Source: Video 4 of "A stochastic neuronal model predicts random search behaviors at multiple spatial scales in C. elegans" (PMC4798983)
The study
The authors track freely crawling C. elegans at high spatial resolution during food search, and use the worm's velocity along its own track to build and test a model of how its locomotory states are controlled.

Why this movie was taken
It is one of four example clips illustrating locomotory behaviour. A single worm (adult hermaphrodite in these assays; presumably wild type, but the genotype is not stated for this clip) crawls on a foodless agar plate. A black ink spot, about 40 µm across, is painted near the middle of the body for tracking. A motorized stage moves continuously to keep the spot near the centre of the frame, so stage movement is judged from the white streaks in the background, which are segments of the worm's earlier track. The worm is stationary when the spot does not move relative to the streaks. A label at upper left names the behavioural state. The event is shown at normal speed, then slowed about 5-fold (marked on screen). Recordings were made at about 30 frames per second. Single view, greyscale, no fluorescence, no scale bar or clock visible in the frames supplied.

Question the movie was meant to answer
How does the worm's movement along its track, in direction and speed, behave over the clip?

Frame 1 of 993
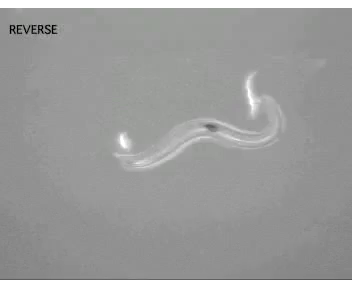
The worm is probably backing up as the clip opens: the on-screen label reads REVERSE, though one frame cannot show motion. An adult *C. elegans* crawls on its side, bending dorsoventrally as dorsal and ventral body-wall muscles contract in alternation against a pressurised body and cuticle. The bends travel opposite to the direction of progress, so waves running head to tail drive it forward and waves running tail to head drive it backward.

Other work shows that B-type cholinergic motor neurons drive forward waves and A-type drive backward ones, while GABAergic D neurons relax the opposing muscle. Command interneurons select between them, mainly AVB and PVC for forward and AVA, AVD and AVE for reverse. None of these cells is visible here; their activity can only be inferred from movement of the ink spot relative to the old track segments, which tests how direction and speed change.

The body now holds a crawling posture, with a crest near the spot, opposite bends on either side and one end strongly curled. This shows patterned muscle contraction, but not which way the wave is travelling. Head and tail cannot be told apart yet, because neither tip is clearly outlined and a bright piece of track lies close to each.

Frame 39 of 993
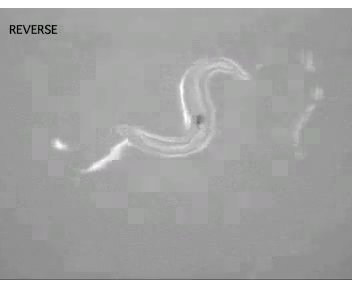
The worm is reversing, carrying its mid-body spot steadily past the old track marks by roughly a third of a body length in 1.3 s. The end that was curled now leads, while the opposite end withdraws and leaves a fresh groove. If the REVERSE label is right, the leading end is the tail, and its slender taper in this frame fits that.

Bends stay nearly fixed on the agar while the body slides through them: the spot leaves its crest, passes through the next bend and climbs the far side, as that crest reaches the trailing head. Along the body, then, the wave runs tail to head, with a new bend forming at the tail. Little sideways slip means muscle work becomes backward progress. A-type motor neurons, under AVA-dominated command, probably drive this; the spot shows no sustained halt or change of direction.

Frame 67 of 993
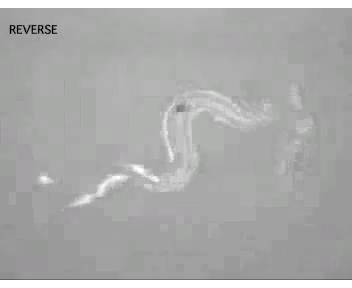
The worm keeps reversing, and its tail is starting another bend. The mid-body spot climbs from the flank of one bend almost to the next crest, just over a fifth of a body length past the old track marks, while the head withdraws through the bend behind it and leaves a lengthening groove. Beyond the crest the leading tail first straightens, then appears to curve the opposite way, adding a half-wave for the rest of the body to follow.

The spot eases in mid-interval, from about 0.24 to 0.20 body lengths per second, and then recovers to about 0.26, but it never stops or turns back. Reverse drive therefore persists with modestly varying speed; the dip could come from drive or from the changing shape of the posterior body.

In other work, A-type motor neurons act as local oscillators for backward crawling, and AVA sets their activity (PMC5780044). The new tail bend fits rhythm from posterior A neurons, though movement alone cannot show this.

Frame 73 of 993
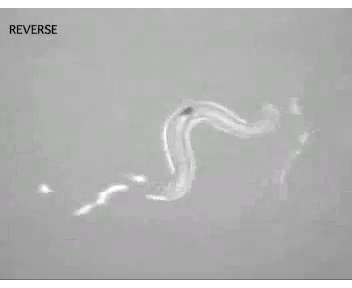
The worm goes on reversing at a fairly steady pace. In about 0.2 s the mid-body spot advances roughly a twentieth of a body length past the old track marks, moving off the flank and onto the crest. At about 0.25 body lengths per second it holds the speed regained after the brief easing of the last interval, and nothing yet suggests the reverse drive is failing.

The crest itself stays put on the agar, so the worm is still slipping little sideways. The tail now shows more clearly and curves opposite to the crest, strengthening the reading that a new half-wave has begun there. Its muscles on the inside of the curve are probably contracting under posterior A-type neurons while D neurons relax the other side.

The head withdraws around its bend, exposing more groove. In other work, tyramine from RIM suppresses head swings during touch-evoked reversals (PMC3614513); the head is too blurred here to test that.

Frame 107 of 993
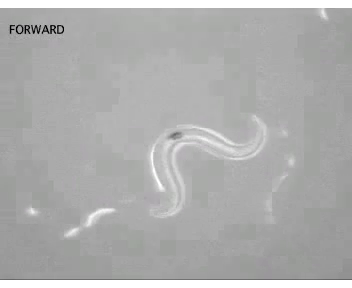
The worm brakes out of its reversal, passes through a brief near-standstill and sets off forward. The mid-body spot backs by about 7% of a body length past the old track marks, most of it at the earlier steady pace, then slows to nothing within about 0.2 s, beginning while the label still reads REVERSE. The PAUSE label lasts about 0.4 s, yet the spot is nearly still only for the first half of it and then creeps headward, covering about 2–3% of a body length. By the current frame (label FORWARD) it has retraced all of its backward gain at a little over half the reverse pace. The head re-enters the groove it had just vacated, supporting the head–tail assignment.

The worm keeps much the same S-shape through the switch, its tail hook deepening as it brakes, so the wave begins to run head to tail through existing bends rather than after a sharp turn. Muscle tone probably persists during the halt while the command circuit changes state.

In other work, AVA depolarises during reversals and AVB supports forward crawling, through opposing networks. Here AVA drive has probably fallen and AVB has engaged B-type neurons; the pause may be a brief interval when neither dominates, or simply the passage of velocity through zero.

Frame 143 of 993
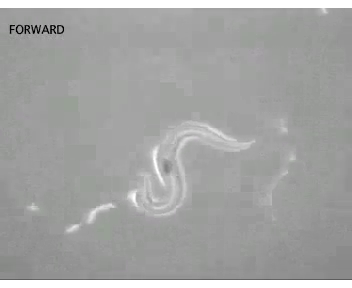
The worm keeps crawling forward and swings its head into a much tighter bend, probably beginning a change of heading. In about 1.2 s the mid-body spot travels nearly a fifth of a body length headward past the old track marks, without stopping. The tail slides out of its hook and straightens as the body passes through bends that stay nearly fixed, now running head to tail along the animal. This strengthens the reading that the forward state is established.

The head first extends toward the older track, then curls back until it points alongside its own anterior body, forming a U rather than continuing along that track. Anterior muscles on the inside of the curve must be strongly shortened while the rest of the body keeps its normal undulation.

In other work, long touch-evoked reversals often end in deep ventral "omega" turns, whereas short ones mostly end in shallower head bends (PMC3614513); SMD and RIV head motor neurons are implicated in such turns. One may be starting here, but neither the ventral side nor a completed turn is visible yet, and the clip does not show how long the reversal had lasted.

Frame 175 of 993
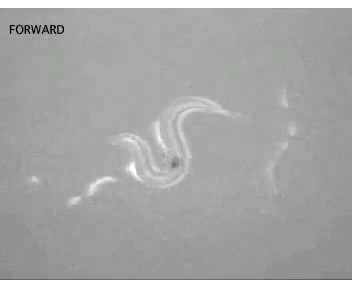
The worm keeps moving forward and unwinds its tight head bend into an ordinary crawling wave, so no omega turn follows. The head slides out of the U, then curls the opposite way, away from its own body, adding a new half-wave at the front. The U stays nearly in place on the agar as the mid-body spot moves into it and the tail is drawn round the crest behind.

The spot advances about an eighth of a body length in just over 1 s without stopping. That is roughly 0.11 body lengths per second, about a third slower than in the last interval, and it is slower still at the end. Forward drive therefore persists through a large-amplitude bend, but forward speed declines; weaker drive or the extra drag of a tightly bent body could explain this.

The head muscles have probably switched their stronger contraction from one side to the other. In other work, head motor neurons including SMD and RMD shape such bends, and B-type neurons sense bending of the body ahead of them, passing each bend tailward. The fixed U through which the body passes fits that coupling but does not prove it.

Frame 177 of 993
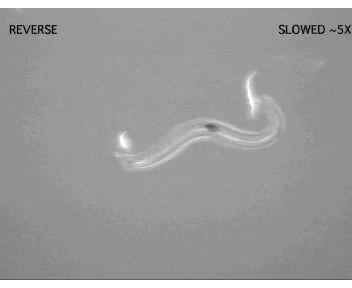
The worm has not switched from forward back to reverse. The clip has restarted as the roughly fivefold slowed replay, returning the animal to the reversal at the start. Its posture matches the opening, with the mid-body spot near a crest, opposite bends on either side and one end strongly curled. The abrupt loss of the deep bends and the changed surrounding track marks therefore reflect a cut, not muscle action or a new command state.

By the earlier head–tail assignment, the curled end is the tail, about to lead backward, and the opposite end is the head. Reverse drive is probably active again in this replayed moment, with A-type motor neurons sending bends tailward to headward, but the spot has not yet moved measurably.

About one second of replay now represents 0.2 s of worm time. The coming reversal–pause–forward sequence will be the same event seen again, so it can refine the timing of the switch but not show that it recurs.

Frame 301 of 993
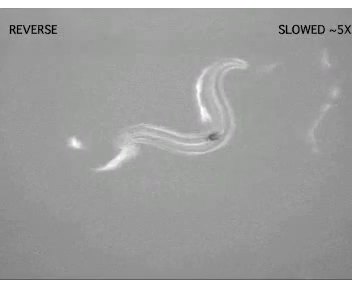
The worm reverses at a moderately uneven pace without stopping, and the slowed replay shows how its tail starts the next backward bend. The mid-body spot moves off its crest, down the flank and into the next bend, covering about a quarter of a body length past the old track marks in about 0.9 s of worm time. The small speed changes are too close to measurement error to show varying drive.

The tail uncurls over the first 0.4 s or so, then bends the opposite way into a clear hook as the head withdraws and lengthens its groove. Posterior muscles have therefore probably swapped roles: the side that was shortened relaxes, perhaps under D-neuron inhibition, while posterior A-type neurons excite the other.

The tail also slides alongside a curved old track segment, so the groove or its water film may help guide it; this reversal of curvature alone cannot separate such guidance from an intrinsic rhythm.

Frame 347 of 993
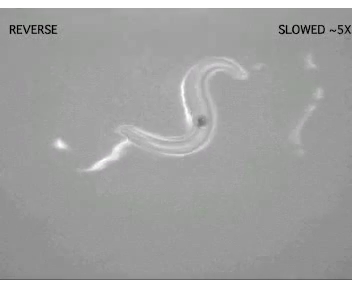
The worm is still reversing and deepens the tail bend that will shape the next part of its backward path. In about 0.3 s of worm time, its mid-body spot climbs away from the bend next to it and draws level with the lower end of the old track segment beside the body, just under a tenth of a body length. The average pace may be slightly below that of the last interval, but the step-to-step differences are within error, so this is not evidence of failing reverse drive.

The tail tip changes from lying nearly straight off the hook to pointing back around it, while the head withdraws and the anterior bend shrinks. The tail-to-head wave thus gains curvature behind as it loses it in front, probably through continued posterior A-type drive to the muscle inside the hook.

The tail also turns away from the faint old track ahead of it, so that groove is not simply steering it, which modestly favours active bending.

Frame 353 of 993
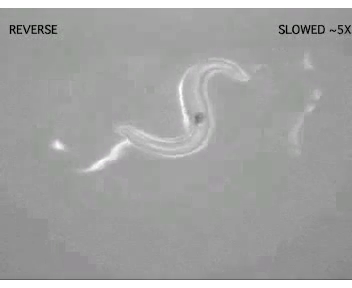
The worm keeps reversing with no visible change in direction or command state. Only about 0.04 s of worm time passes, and the mid-body spot moves roughly 1% of a body length tailward past the end of the old track segment beside it. The pace is hard to judge over so short a step; it looks no slower than before, so reverse drive, probably through AVA and the A-type motor neurons, shows no sign of failing.

The tail tip advances by a similar small amount around the outside of its hook and passes beside the faint old track rather than entering it. This agrees with the earlier hint that the tail bends actively, with posterior muscle still shortened on the inside of the hook. Head withdrawal is too slight to measure through the compression blur, so any lag between the two ends cannot be read as a change in the body wave.

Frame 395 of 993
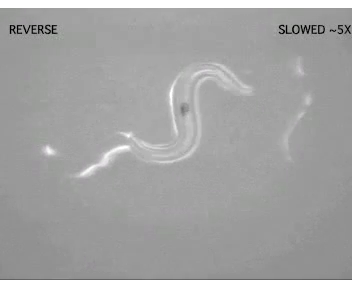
The worm is still reversing, feeding its mid-body into the straight stretch between the two opposite bends. In about 0.3 s of worm time the ink spot moves roughly 7% of a body length tailward past the old track marks. That is perhaps slightly below the replay's earlier average, but the spot never halts, so it gives no clear sign that AVA-led reverse drive is waning.

The tail advances by a similar amount around its hook, whose crest stays nearly fixed on the agar. Just behind the crest the body remains strongly curved, while the very tip levels out. Posterior muscle inside the hook is probably still shortened as the tip relaxes, perhaps the start of the next half-wave, though it is too small to be sure.

The head withdraws equally and exposes more groove. The fine spur it leaves stays still on the agar, so it is probably groove edge or water film rather than the worm's own tapered end, which removes one reason to mistake this end for a tail.

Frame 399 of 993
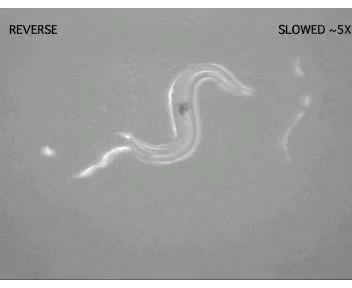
The worm is still in its reversal, with no visible change in direction or command state. Only about 0.03 s of worm time passes. Set against the old track marks, the mid-body spot edges tailward by no more than about 1% of a body length, and the tail tip creeps a similarly small distance ahead.

Both shifts are near the limit of measurement, because compression smears the spot in the current frame. They agree in direction with continued backward crawling but say nothing about its speed. The slight levelling of the tail tip noted last time has not clearly grown, so the start of a new half-wave remains unconfirmed.

The two opposite bends hold their shape and place. That fits sustained, patterned muscle contraction, probably still under AVA and A-type motor neuron drive. In the normal-speed showing the halt came later in the reversal, so its absence here is expected.

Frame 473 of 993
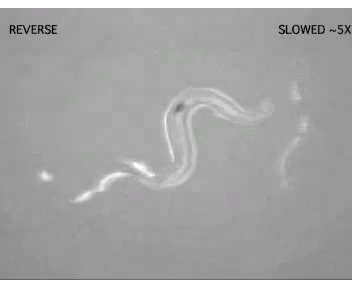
The worm keeps reversing, and its tail now commits to the next half-wave. In about 0.5 s of worm time the mid-body spot moves roughly 12% of a body length tailward past the old track marks, up onto the shoulder of the crest. The tail tip, only levelling before, turns clearly to the opposite side late in the interval, which confirms the half-wave I left open. Posterior muscle has probably switched its stronger contraction to the other side, under A-type and D neuron control.

Both older bends stay fixed on the agar while the head withdraws through its shrinking bend, so there is little sideways slip.

The spot covers more ground in the second half than in the first, roughly 7% against 5%: speed dips to about 0.20 body lengths per second and recovers to about 0.28. The same dip and recovery appeared at normal speed. Reverse drive may fluctuate, or the tail's new bend, which forms as speed recovers, may be adding thrust; nothing yet signals the coming halt.

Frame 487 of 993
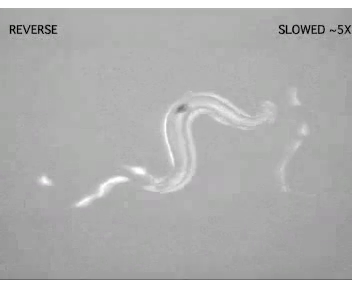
The worm keeps reversing without a halt. In about 0.1 s of worm time its mid-body spot moves roughly 2% of a body length tailward past the old track marks, higher on the shoulder of the crest. That is close to the pace of the previous interval, so the modest quickening noted there neither clearly builds nor collapses, and reverse drive, probably AVA acting through A-type motor neurons, shows no measurable decline.

The leading tail keeps its turn away from the crest and edges onward, so the half-wave begun earlier persists. Posterior muscle inside that turn is probably still shortened.

At the other end, the tapered head draws back and leaves a clear gap from the old track ahead of it. Much of this appears abruptly as the compressed image sharpens, so it does not show a sudden head movement. The two main bends stay nearly fixed on the agar, which again indicates little sideways slip.

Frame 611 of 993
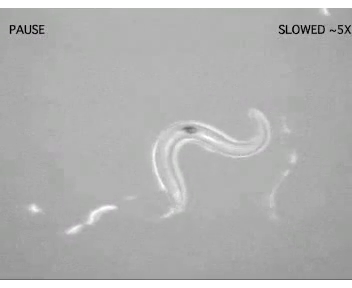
The worm holds its reverse pace, then brakes to a halt in only about 0.2 s and begins to creep forward. Per 0.14 s of worm time, the mid-body spot moves tailward past the old track marks by about 3.5% of a body length in each early step, then roughly 2%, then barely at all as the label becomes PAUSE. It stays within about half a per cent of a body length for roughly 0.2 s and then drifts headward, nearly 2% in total by the current frame, in steps that grow. Velocity thus seems to pass smoothly through zero, with sharp braking and a slower start. Braking begins while the label still reads REVERSE, and most of the labelled pause is already slow forward movement.

The tail deepens its hook during braking, then nearly stops, while the S-shape persists. Muscles are therefore probably still contracted as bend propagation stalls.

Falling AVA drive alongside rising AVB drive would fit this crossing, but an abrupt switch smoothed by slow muscle and body mechanics would look similar. The earliest creep could also be elastic recoil of the bent body, which sustained forward travel would help rule out.

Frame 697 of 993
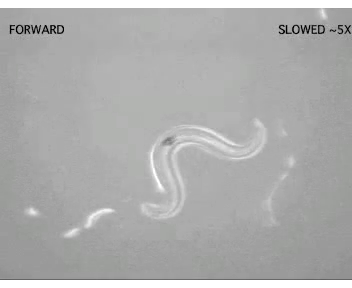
The worm turns its creep into sustained forward crawling. Against the old track marks, the mid-body spot travels about 10% of a body length headward in roughly 0.6 s of worm time: between 2% and 3% in the first third, about 3% in the second and just over 4% in the last. Velocity therefore builds gradually after crossing zero, with no jump to a set forward pace, and reaches about 0.2 body lengths per second, not far below the reversal. Continued travel, with new curvature at the head, argues that the movement is no longer just elastic recoil.

The blunt head first re-enters the groove it left, then pushes past it toward the older track and deepens its bend. Anterior muscle on the inside must be shortening, though the groove may also guide it. The tail is drawn back around its hook while the main bends stay nearly fixed on the agar, so forward travel starts through existing curvature.

Probably B-type neurons under AVB now drive the wave as A-type output falls. The smooth ramp could reflect a graded handover, or an abrupt one smoothed by muscle and body mechanics; movement alone cannot tell.

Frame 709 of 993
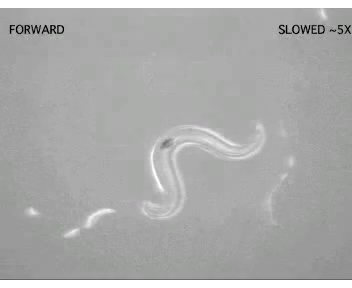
The worm keeps crawling forward, and its head begins to curl into the tight bend seen at normal speed. In about 0.08 s of worm time the mid-body spot slips between 1% and 2% of a body length headward past the old track marks, which roughly matches its recent forward pace. Over so short a step this shows that forward drive is holding, probably through AVB and B-type neurons, but not whether it is still building.

The head tip moves little along the track but tilts away from the older track ahead and back toward its own anterior body. Muscle on the inside of that bend is probably shortening further under head motor neuron drive. Turning off the old line makes my suggested groove guidance less likely. The tail is drawn a similar small distance around its hook while the main bends stay fixed on the agar, so bending at the head adds to forward travel without interrupting it.

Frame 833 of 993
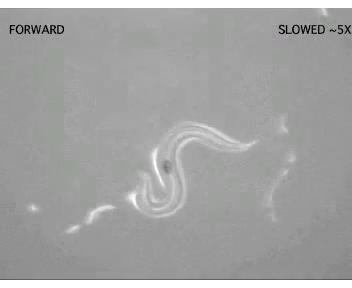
The worm keeps crawling forward while its head closes the tight U seen at normal speed. In about 0.9 s of worm time its mid-body spot travels roughly 13% of a body length headward past the old track marks. It covers about 4% in the first third, 5% in the second and 4% in the last. Velocity has therefore stopped climbing and fluctuates between about 0.12 and 0.19 body lengths per second, below that of the reversal, so AVB and B-type drive probably persists without giving a constant speed.

The U's outer curve shifts little on the agar while the head extends from it, back alongside its own anterior body. Anterior muscle inside the bend probably stays shortened as more body feeds through, with head motor neurons setting the bend and B-type neurons passing it tailward. Late on, the head tip tilts slightly outward, perhaps the start of the opposite bend already seen at normal speed.

The tail slides out of its hook and straightens, so curvature is gained in front as it is lost behind.

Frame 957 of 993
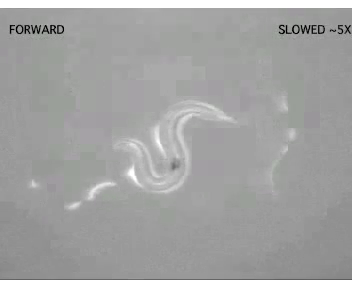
The worm keeps crawling forward and reverses its head bend, confirming the slight outward tilt noted last time. In about 0.9 s of worm time the head slides out of the U, leans away from its own anterior body and then hooks the opposite way. Muscle on the formerly shortened side of the head has probably relaxed while the other side contracts. In other work, SMD motor neurons facilitate head bending and GABAergic RME neurons limit its depth (PMC4854516).

The mid-body spot travels roughly 11% of a body length headward past the old track marks and begins to enter the U, without halting. This is less than the previous 13%, agreeing with the slowing seen at normal speed, and most of the loss comes after the first third, when pace falls from about 0.15 to 0.1 body lengths per second as the head unbends.

The tail follows by a similar distance while the U and the crest stay nearly fixed on the agar. Forward drive, probably AVB with B-type neurons, therefore persists at a variable speed through a strong change of head direction.

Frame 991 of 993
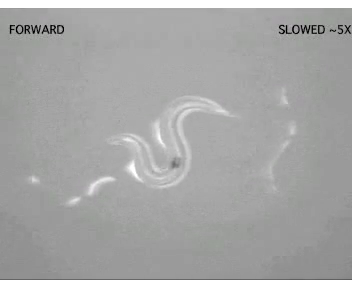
The worm is still crawling forward as the clip ends, extending its head out of the newest bend. In about 0.2 s of worm time the mid-body spot moves just under 2% of a body length headward past the old track marks, farther into the U. At about 0.07 body lengths per second this is slower than the previous interval and continues the decline seen at the end of the normal-speed showing. Weaker forward drive or the extra drag of a strongly bent body could explain it.

The head gains slightly more ground, and its tip flattens rather than curling tighter, while the crest behind it stays fixed on the agar. The tail follows around the rear crest. Head muscle has probably stopped deepening this bend, and B-type neurons under AVB continue the wave behind.

Over the whole event, velocity along the track brakes sharply, crosses zero through a brief near-standstill, builds more slowly in the other direction to about 0.2 body lengths per second and then wanes. A graded handover between reverse and forward command circuits could produce this, but so could an abrupt switch smoothed by muscle and body mechanics, and one event cannot show whether the pause is a distinct neural state or just the crossing.

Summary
A crawling *C. elegans* turns alternating dorsal and ventral muscle contraction into travel, because its bends stay nearly fixed on the agar while the body slides through them. Waves running tail to head carry it backward, and waves running head to tail carry it forward.

At normal speed (frames 1 to about 176, roughly 6 s) the worm reverses for nearly 3 s, covering about 0.7 body lengths while its tail forms successive bends. It then brakes within about 0.2 s, is labelled PAUSE for about 0.4 s (frames 85–96) and is moving clearly forward by 3.5 s (frame 107). It keeps its S-shape through the switch. By 4.8 s (frame 143) the head has curled into a tight U, and by 5.8 s (frame 175) it is bending the opposite way, without completing an omega turn.

Frames 177–993 replay the same event slower, about 4.6-fold as measured. From other work, AVA with A-type motor neurons probably drives the reversal, and AVB with B-type neurons the forward run. No neuron is visible here.

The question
The worm moves backward, slows through zero and then moves forward more slowly. Reverse pace is about 0.25 body lengths per second, dipping to 0.20 once. Forward pace builds to about 0.2, fluctuates around 0.15 and falls to about 0.07 by the end.

Direction is answered clearly: the spot passes the old track marks tailward until about frames 85 and 567, and headward afterwards. Speed is largely answered. Braking starts before the PAUSE label, about frame 537 in the replay, and takes about 0.2 s. The spot then stays within half a per cent of a body length for only about 0.2 s and creeps headward, about 2% in all under the PAUSE label. Forward velocity takes about 0.8 s to build, so the crossing is smooth but lopsided. In the companion forward–pause–reverse clip the spot stays nearly still for about 0.4 s, so the standstill here is shorter. Values are estimates from compressed frames. One event, shown twice, cannot show whether the pause is a distinct state or only a crossing through zero.

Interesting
1. The S-shape survives the halt (frames 563–611). Muscle tone may persist while wave propagation stalls, so the first forward creep could include elastic recoil. In the companion forward–pause–forward clip the worm also drifts back by about 2% of a body length before going forward again, so a small creep alone does not mark a switch. The shape is clear, but the cause is uncertain. Calcium imaging of body muscle through reversals would test it, as would silencing motor neurons optogenetically at the halt to isolate recoil.

2. The head makes a U and then unbends (frames 143–175, 833–991) instead of completing an omega turn, while forward speed declines. In other work on touch-evoked reversals, omega turns mostly follow long reversals (PMC3614513); this clip opens mid-reversal, so its full length is unknown. Reorientation may be graded, with head motor neurons setting bend depth. The movement is clear, but the cells are a guess. Many reversals could be scored for length and bend depth, with SMD or RIV imaged or ablated.

3. The tail hooks away from an old groove during reversal (frames 301–353). This modestly favours an intrinsic posterior rhythm over groove guidance. Confidence is low, from one instance. Reversals on fresh and grooved agar could be compared, with posterior A-type neurons silenced.

